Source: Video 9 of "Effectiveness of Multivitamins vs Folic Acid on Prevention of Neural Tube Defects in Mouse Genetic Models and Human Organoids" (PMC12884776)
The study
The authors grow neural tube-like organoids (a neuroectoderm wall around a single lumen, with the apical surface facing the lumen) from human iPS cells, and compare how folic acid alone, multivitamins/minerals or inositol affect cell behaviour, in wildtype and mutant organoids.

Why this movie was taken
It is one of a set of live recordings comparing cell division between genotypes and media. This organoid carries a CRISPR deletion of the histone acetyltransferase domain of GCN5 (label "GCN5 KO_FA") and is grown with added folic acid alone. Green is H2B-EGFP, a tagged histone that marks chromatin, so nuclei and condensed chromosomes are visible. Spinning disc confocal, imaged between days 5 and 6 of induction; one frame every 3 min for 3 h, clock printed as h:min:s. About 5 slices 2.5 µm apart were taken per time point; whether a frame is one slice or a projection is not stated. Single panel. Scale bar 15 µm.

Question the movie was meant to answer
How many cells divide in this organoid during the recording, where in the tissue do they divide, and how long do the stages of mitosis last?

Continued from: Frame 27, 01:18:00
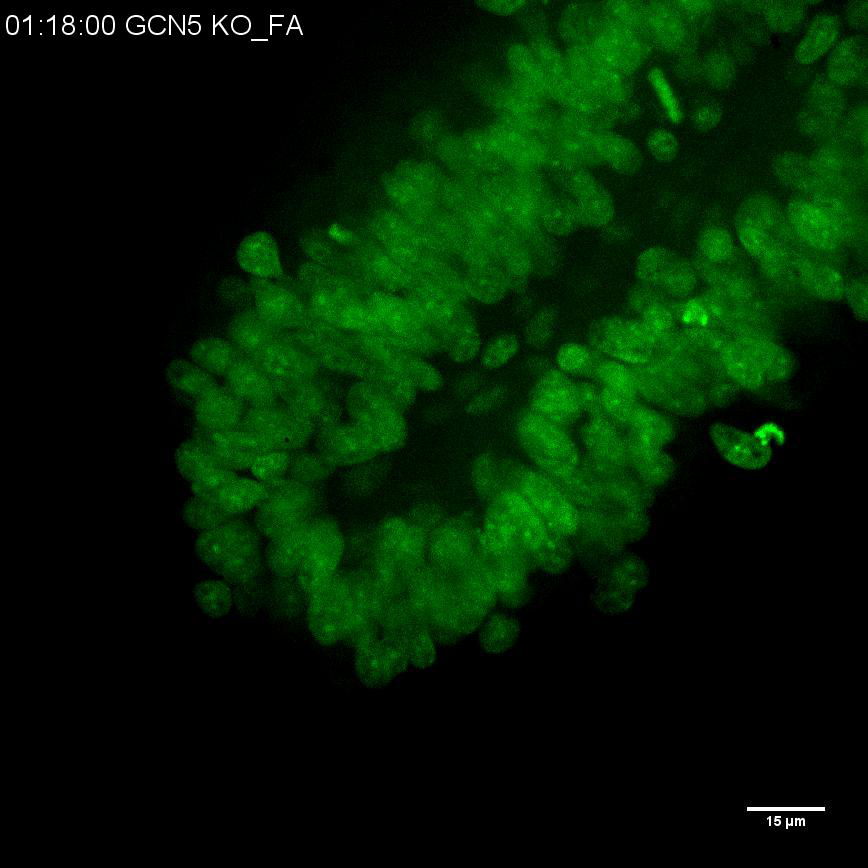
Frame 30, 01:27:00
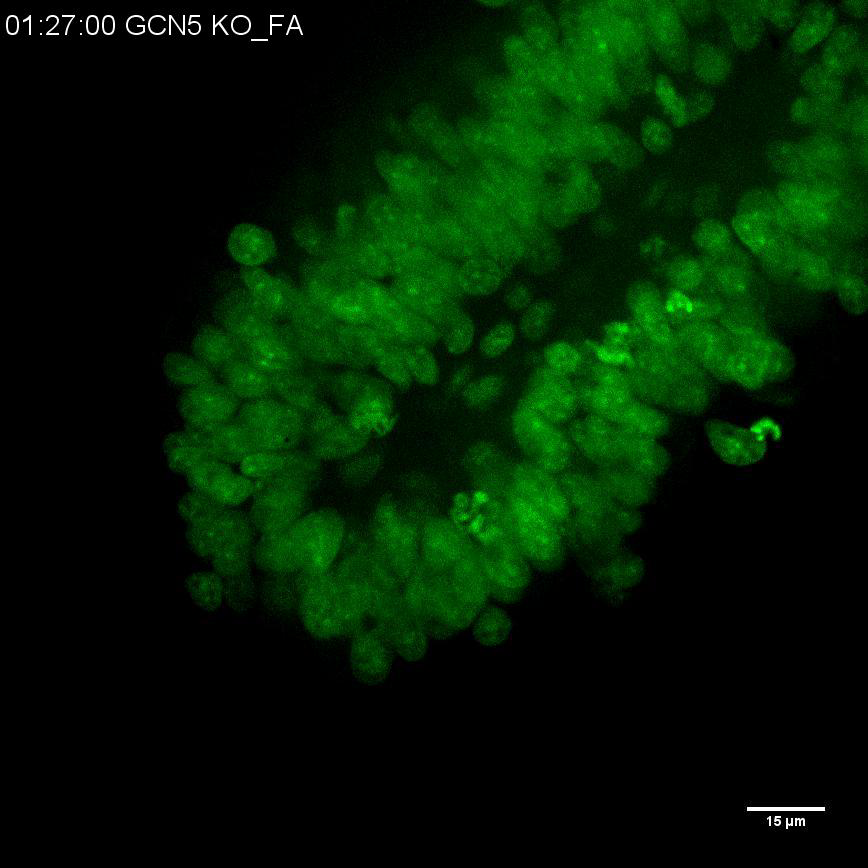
A fresh round of mitotic entry begins at the lumen, ending the lull. On the wall with the finished central division, a large, faintly granular nucleus condenses into coarse chromatin threads by 81 min, then contracts into a bright, irregular cluster by 84. Nuclear envelope breakdown therefore probably fell within that 3 min, and at 87 the cluster is still ragged, consistent with prometaphase. Near the tip, a few chromatin specks at 81 min become a cluster of thick chromosome clumps by 87. No nucleus was clear there at 78, so this cell probably moved into focus and its entry time is uncertain. On the opposite wall, threads appear by 84 and sharpen by 87: late prophase or prometaphase.

The metaphase plate broadens at 81, narrows at 84 and is ragged at 87, probably because its spindle rocks. It remains unsplit after about 21 min of rough alignment, now at the upper end of earlier estimates, though a delay is not established.

The pyknotic bodies still do not divide.

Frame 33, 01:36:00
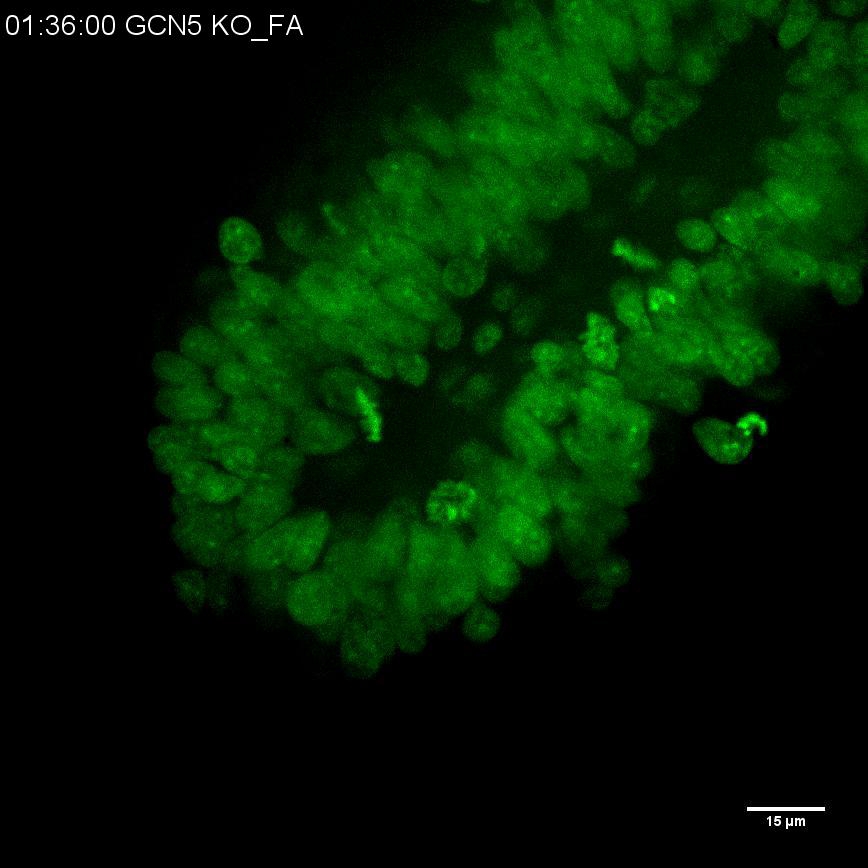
At least three progenitors are now in or near metaphase, but they align at different speeds. On the opposite wall, late prophase or prometaphase threads at 87 min become a bar by 90 and a tight plate about 11-12 µm long by 96, so congression took about 6 min from first visible threads. At the lumen on the central wall, faint specks at 87 become an irregular band by 90 and a plate by 93. That cell probably came into focus, so its entry is untimed.

Its neighbour is slower: the cluster opens into a rosette at 90 and is still broad and ragged at 96, about 12 min after probable envelope breakdown. Tilt could hide a plate. The tip cell's clumps spread into a round, ring-like array, either prometaphase or a plate seen face-on.

The long-held metaphase plate is unsplit at 90, about 24 min after rough alignment, then becomes a broad, dim cluster by 96. Anaphase, spindle rotation or focus loss could explain this, so its exit is unproven. The pyknotic bodies do not divide.

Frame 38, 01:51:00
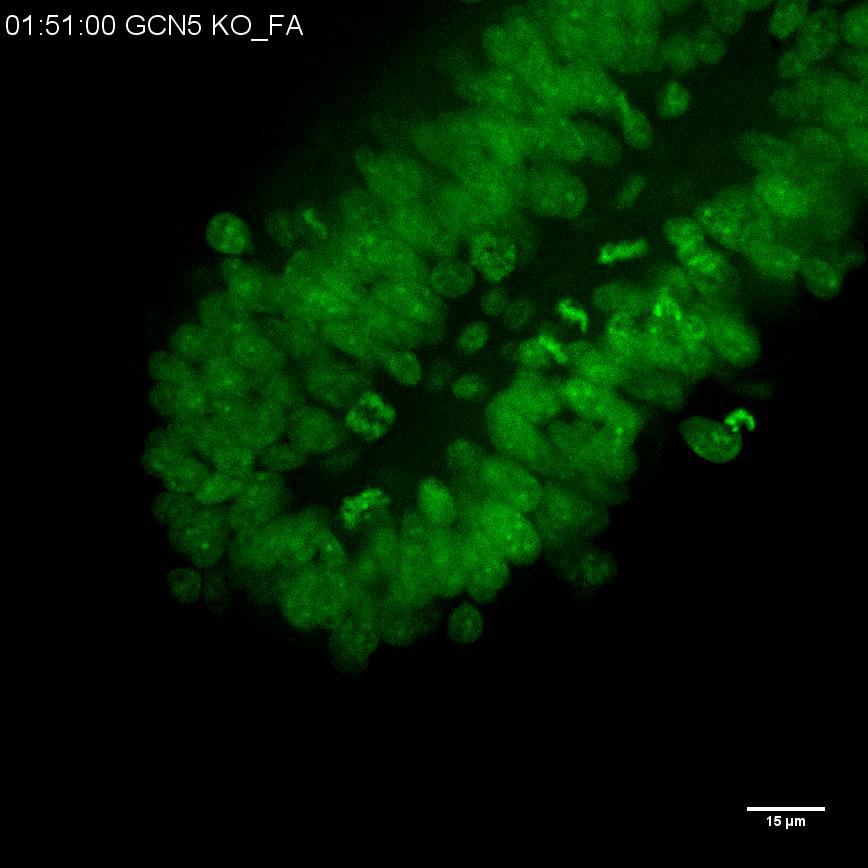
The slow-aligning progenitor on the central wall finally satisfies its spindle checkpoint. Its ragged rosette becomes a tight plate by 102 min, which holds through 108 and splits by 111 into sets about 8 µm apart along the lumen, a planar division. Probable envelope breakdown to anaphase took about 24-30 min, with most of the delay before visible alignment, although tilt may have hidden an earlier plate.

Its neighbour stays in metaphase after at least 15-18 min. Its plate turns about 35° by 99 and then holds, predicting an oblique division. The opposite wall's plate persists to 108, then becomes an open ring by 111, probably early anaphase, or a spindle turned end-on.

Farther along that wall, chromatin specks at 99 become a prometaphase-like rosette by 108. The former long-held metaphase cell has an unknown outcome: its cluster is gone by 105, and the two rounded bodies left there were already neighbouring nuclei at 90.

The tip cell probably divides through the focal plane. Its array shrinks to a small ring at 102, then one dense mass by 108 that swells and dims by 111, as a daughter set would; its sister is out of focus. Beside it another cell forms an irregular chromatin band at 108.

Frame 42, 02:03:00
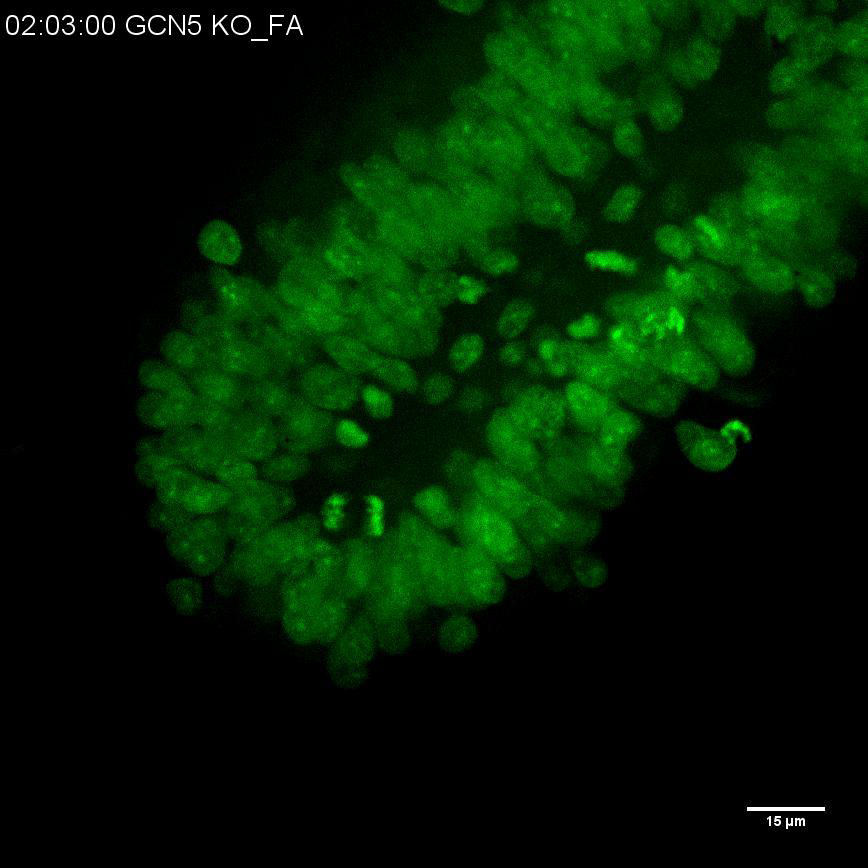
Anaphase begins in several progenitors at the lumen, while one stays in metaphase. The opposite wall's open ring resolves by 114 min into bars about 11 µm apart along the lumen. It was therefore early anaphase, about 12-15 min after plate formation; by 123 the sets are ovals about 8 µm apart, suggesting telophase. The central planar division follows the same course.

Near the tip, the irregular chromatin band seen at 108-111 opens into a round array at 114, becomes an edge-on plate at 117-120 and splits by 123 into sets about 8 µm apart. The spindle probably rotated, so a face-on array may have hidden earlier alignment. Farther along the opposite wall, the rosette, still a broad ring at 114, gives way by 117 to two clumps about 7 µm apart, probably a planar division, some 18 min after its specks appeared.

The central neighbour's plate remains unsplit about 30 min after forming, the longest metaphase tracked so far. One cell cannot establish a GCN5-dependent delay. Its plate swings about 30° by 117, making planar division likelier than the oblique one I predicted.

The fragmented body within the central wall spreads into coarse clumps by 123; continued breakdown or an overlapping prometaphase cell could explain this.

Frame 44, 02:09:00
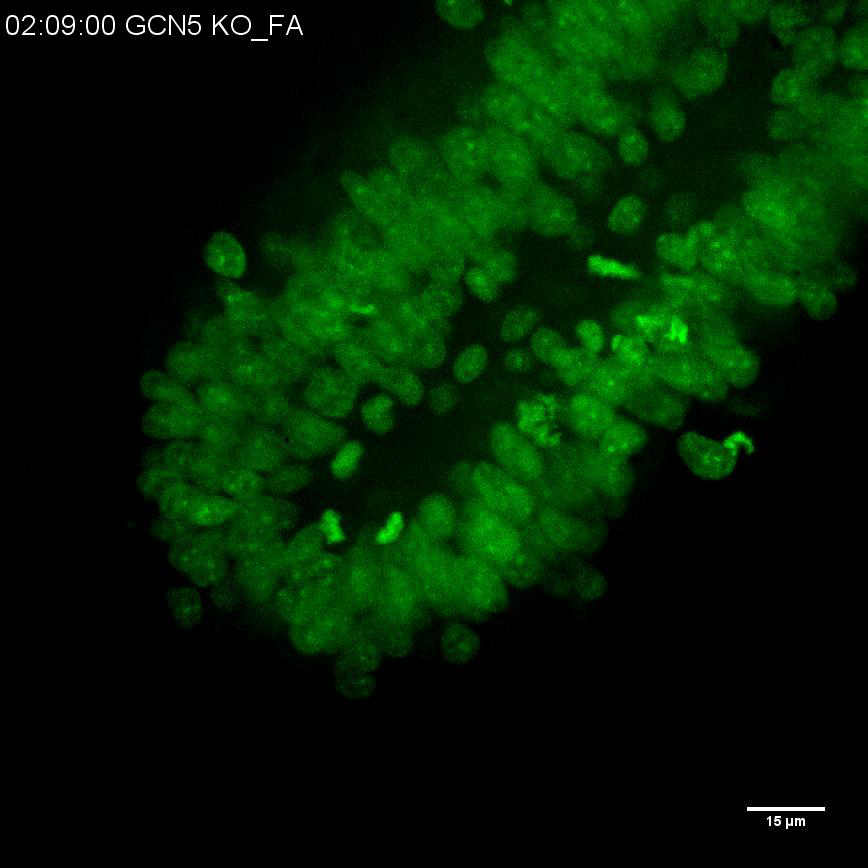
A progenitor in the central wall enters mitosis as others exit. Its granular nucleus, just off the lumen, resolves into separate condensed threads by 126 min and contracts into an irregular, clumped cluster by 129. Nuclear envelope breakdown probably fell in that last step, starting prometaphase.

At the tip, spindle forces pull the sister sets from 8 to about 12 µm apart by 126 min; they then stop separating and by 129 are shorter, compact and tilted, suggesting late anaphase or telophase. The opposite wall's daughters swell and dim while moving from 8 to about 11 µm apart. About 18 min after anaphase began, this fits chromatin decondensation and nuclear reassembly.

The long-held plate is still unsplit after about 36 min, consistent with sustained checkpoint signalling, though the cause is unknown. The fragmented body gathers into uneven clumps without forming a clear plate, so death and a disordered prometaphase both remain possible.

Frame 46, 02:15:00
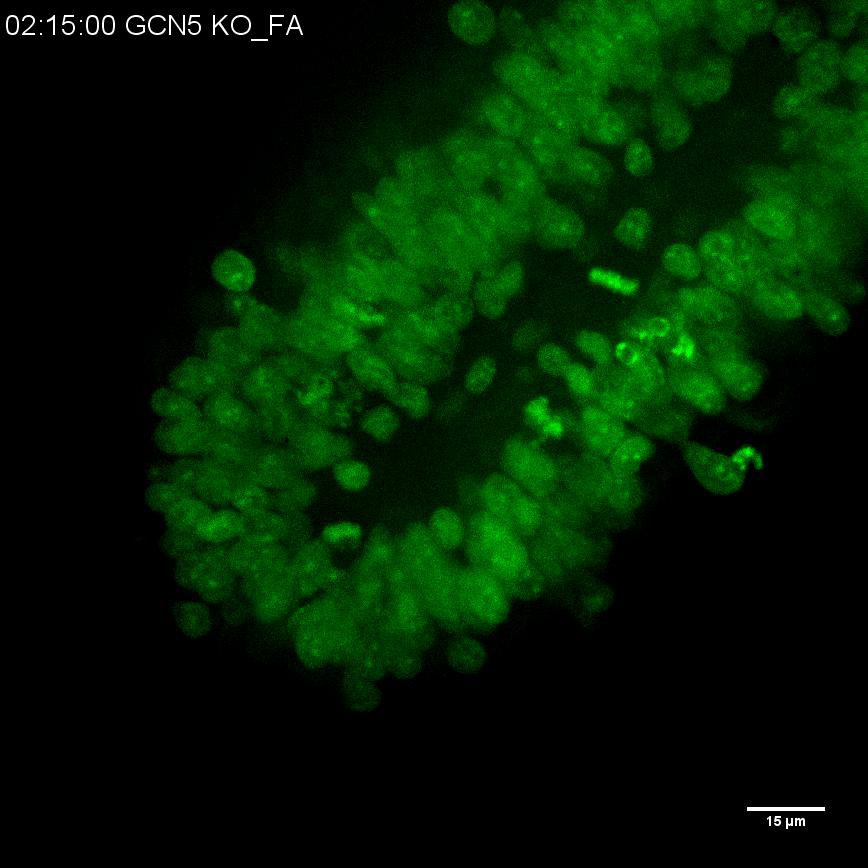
Chromosome congression proceeds quickly in the central wall's newest mitosis. The loose cluster seen at 129 min is still ragged at 132, then tightens by 135 into a dense, uneven bar, probably a plate nearing completion about 6 min after envelope breakdown. The long-held plate farther along remains unsplit after about 42 min, so slow anaphase onset belongs to that cell rather than to the whole tissue.

On the opposite wall, a large granular nucleus just off the lumen breaks into scattered chromatin clumps by 135, suggesting late prophase or early prometaphase. At the tip, one sister set turns by roughly 90° and becomes a compact cap, consistent with telophase; its partner dims and is lost, probably from focus. The opposite wall's earlier daughters are now rounded and smooth, approaching interphase.

The fragmented body resolves into small, hollow chromatin rings beside a bright clump. Chromatin condensed at the rims of separate fragments favours apoptosis over the disordered prometaphase I had left open.

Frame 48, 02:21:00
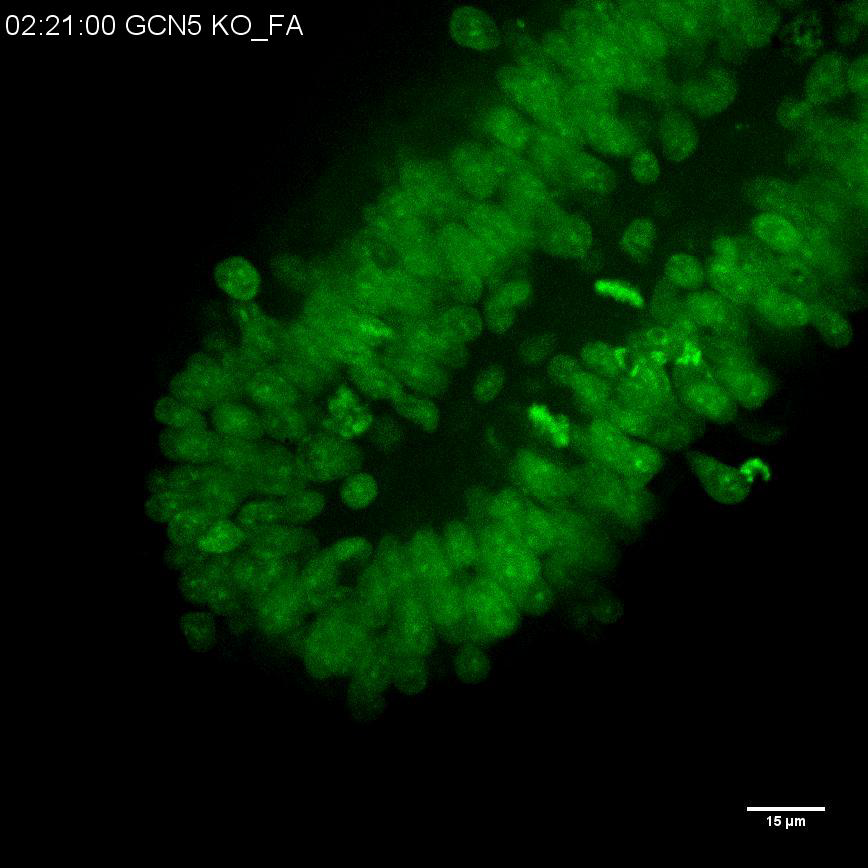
The spindle checkpoint probably remains active in both clearly aligned progenitors, which hold their chromosomes unsplit at the lumen. The central wall's newest cell completes congression by 138 min, when its uneven bar becomes a tight plate, roughly 9 min after probable envelope breakdown. By 141 the plate has swung about 35° and looks ragged, consistent with a rocking spindle. It now stands across the wall, predicting planar division. The long-held plate rocks only slightly and is slightly bowed after about 48 min, so its delay is lengthening without visible dispersal of its chromosomes.

On the opposite wall, the scattered clumps gather into an open array by 138 and a tighter, ragged cluster by 141, supporting prometaphase. Farther along, near the far end of the lumen, a granular nucleus resolves into coarse specks, possibly prophase.

The tip's telophase cap becomes a broad, dim crescent about 18 min after its split was first seen, consistent with decondensation. The dying body's hollow rings give way to irregular pieces, favouring continued apoptotic fragmentation, though focus may contribute.

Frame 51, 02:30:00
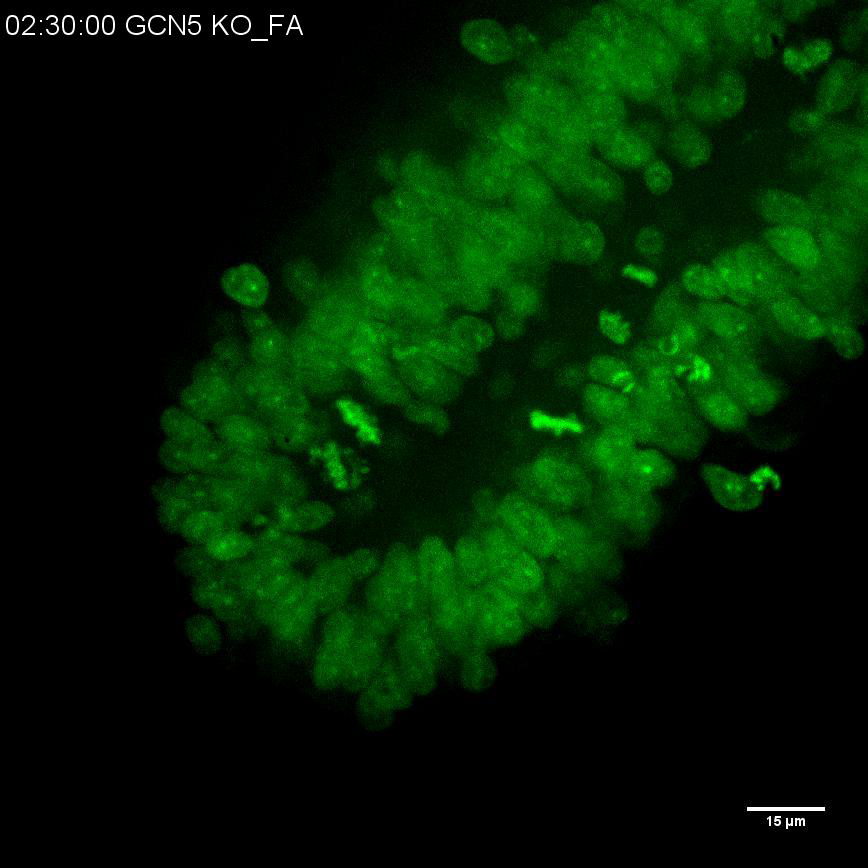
The long-delayed progenitor finally satisfies its spindle checkpoint. Its plate is intact at 144 min, splits into sets about 6 µm apart by 147, and these reach about 11 µm by 150, roughly along the lumen. Metaphase lasted some 51-54 min, yet anaphase then ran at normal speed, so the delay lay before cohesin cleavage, not in chromosome movement. Its cause is unknown.

Three other lumenal cells advance. The opposite wall's ragged cluster becomes a plate by 144 min, about 9 min after chromatin clumps appeared, and holds. Beside it, a granular nucleus condenses into threads by 147 and scattered clumps by 150, suggesting prometaphase. The far-end nucleus becomes a compact, lobed mass, confirming mitotic entry. The central wall's plate swings about 40-45° but stays unsplit after 12 min.

In the dying body, a hollow ring reappears, so its earlier loss was probably focus. Two small parallel bars nearby never separate, favouring apoptotic fragments over anaphase.

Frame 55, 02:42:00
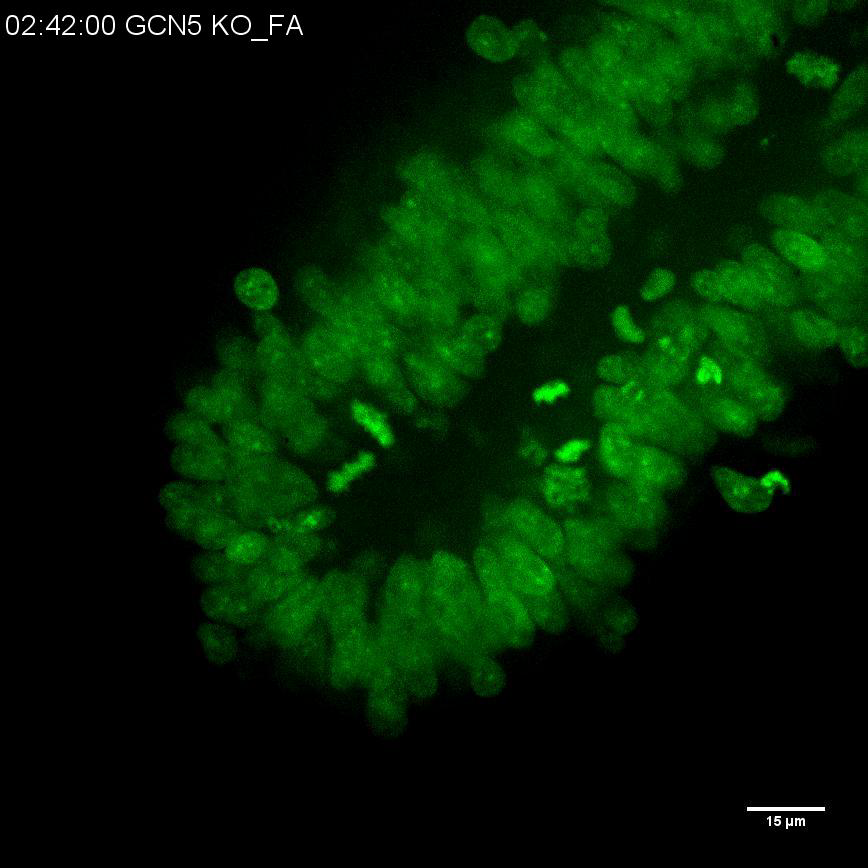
The central wall's rocking plate probably undergoes a tripolar anaphase. A side clump appears at one end of the plate at 153 min, and by 156 three chromatin sets, about 7-9 µm apart, surround an open space, as three spindle poles would produce. The two brighter sets separate to about 12 µm by 162, while the third fades. This replaces my simple planar prediction, though an overlapping cell could supply the third set. A multipolar spindle might also explain the earlier rocking. Anaphase began about 18-20 min after alignment, so there was no long arrest, and one cell cannot implicate GCN5.

Beside it, a granular nucleus condenses into threads by 156 and a compact cluster by 162, suggesting prometaphase. On the opposite wall, scattered chromosomes form a bar by 156, a round array at 159 and a tight plate at 162, probably through spindle rotation; the neighbouring plate stays unsplit after 18 min.

The long-delayed cell's daughters round up and dim, consistent with telophase. The far-end cell remains ragged, probably in prometaphase.

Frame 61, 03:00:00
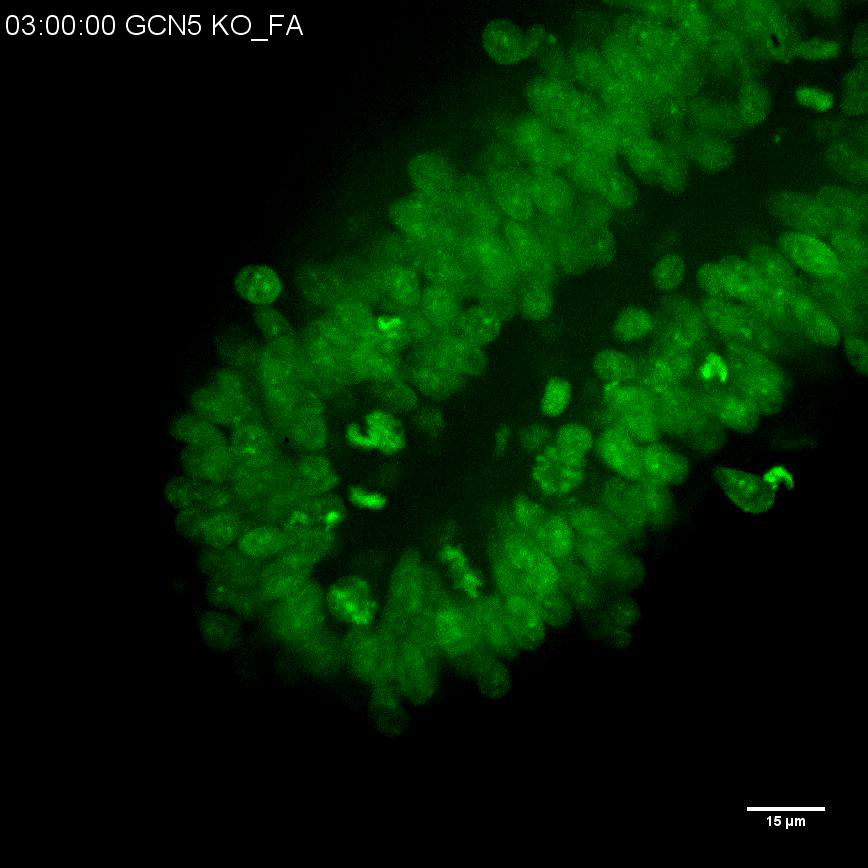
Asynchronous division continues to the recording's end, with every resolved mitosis still apical. On the opposite wall, the plate nearer the tip, tight by 162 min, becomes an open ring at 174 and two sets about 11 µm apart by 177. Its neighbour, the cell whose plate formed at 144, is still one plate at 177, so its metaphase has lasted at least 33 min, second only to the long-delayed cell among those timed. By 180 its chromatin is a broad mass overlapping a sister set; early anaphase or a turned spindle could explain this.

The far-end cell, still ragged at 168, has two sets about 8 µm apart by 171 and 10-11 µm by 174, roughly 21 min after its chromatin compacted. In the lumen, a dim, partly out-of-focus cell passes from plate at 168-171 to ring at 174 and two unequal bars about 10 µm apart by 177, probably another division.

In the probable tripolar division, the two bright sets swell and round up, consistent with telophase. A dim rounded body near the third set's position by 174-180 might be a third daughter nucleus or an interphase neighbour. The adjacent prometaphase cell remains a rosette after 18 min, unless a plate is face-on.

At the tip, one nucleus condenses into clumps and another cell shows a ragged plate. The basal pyknotic bodies never divide.

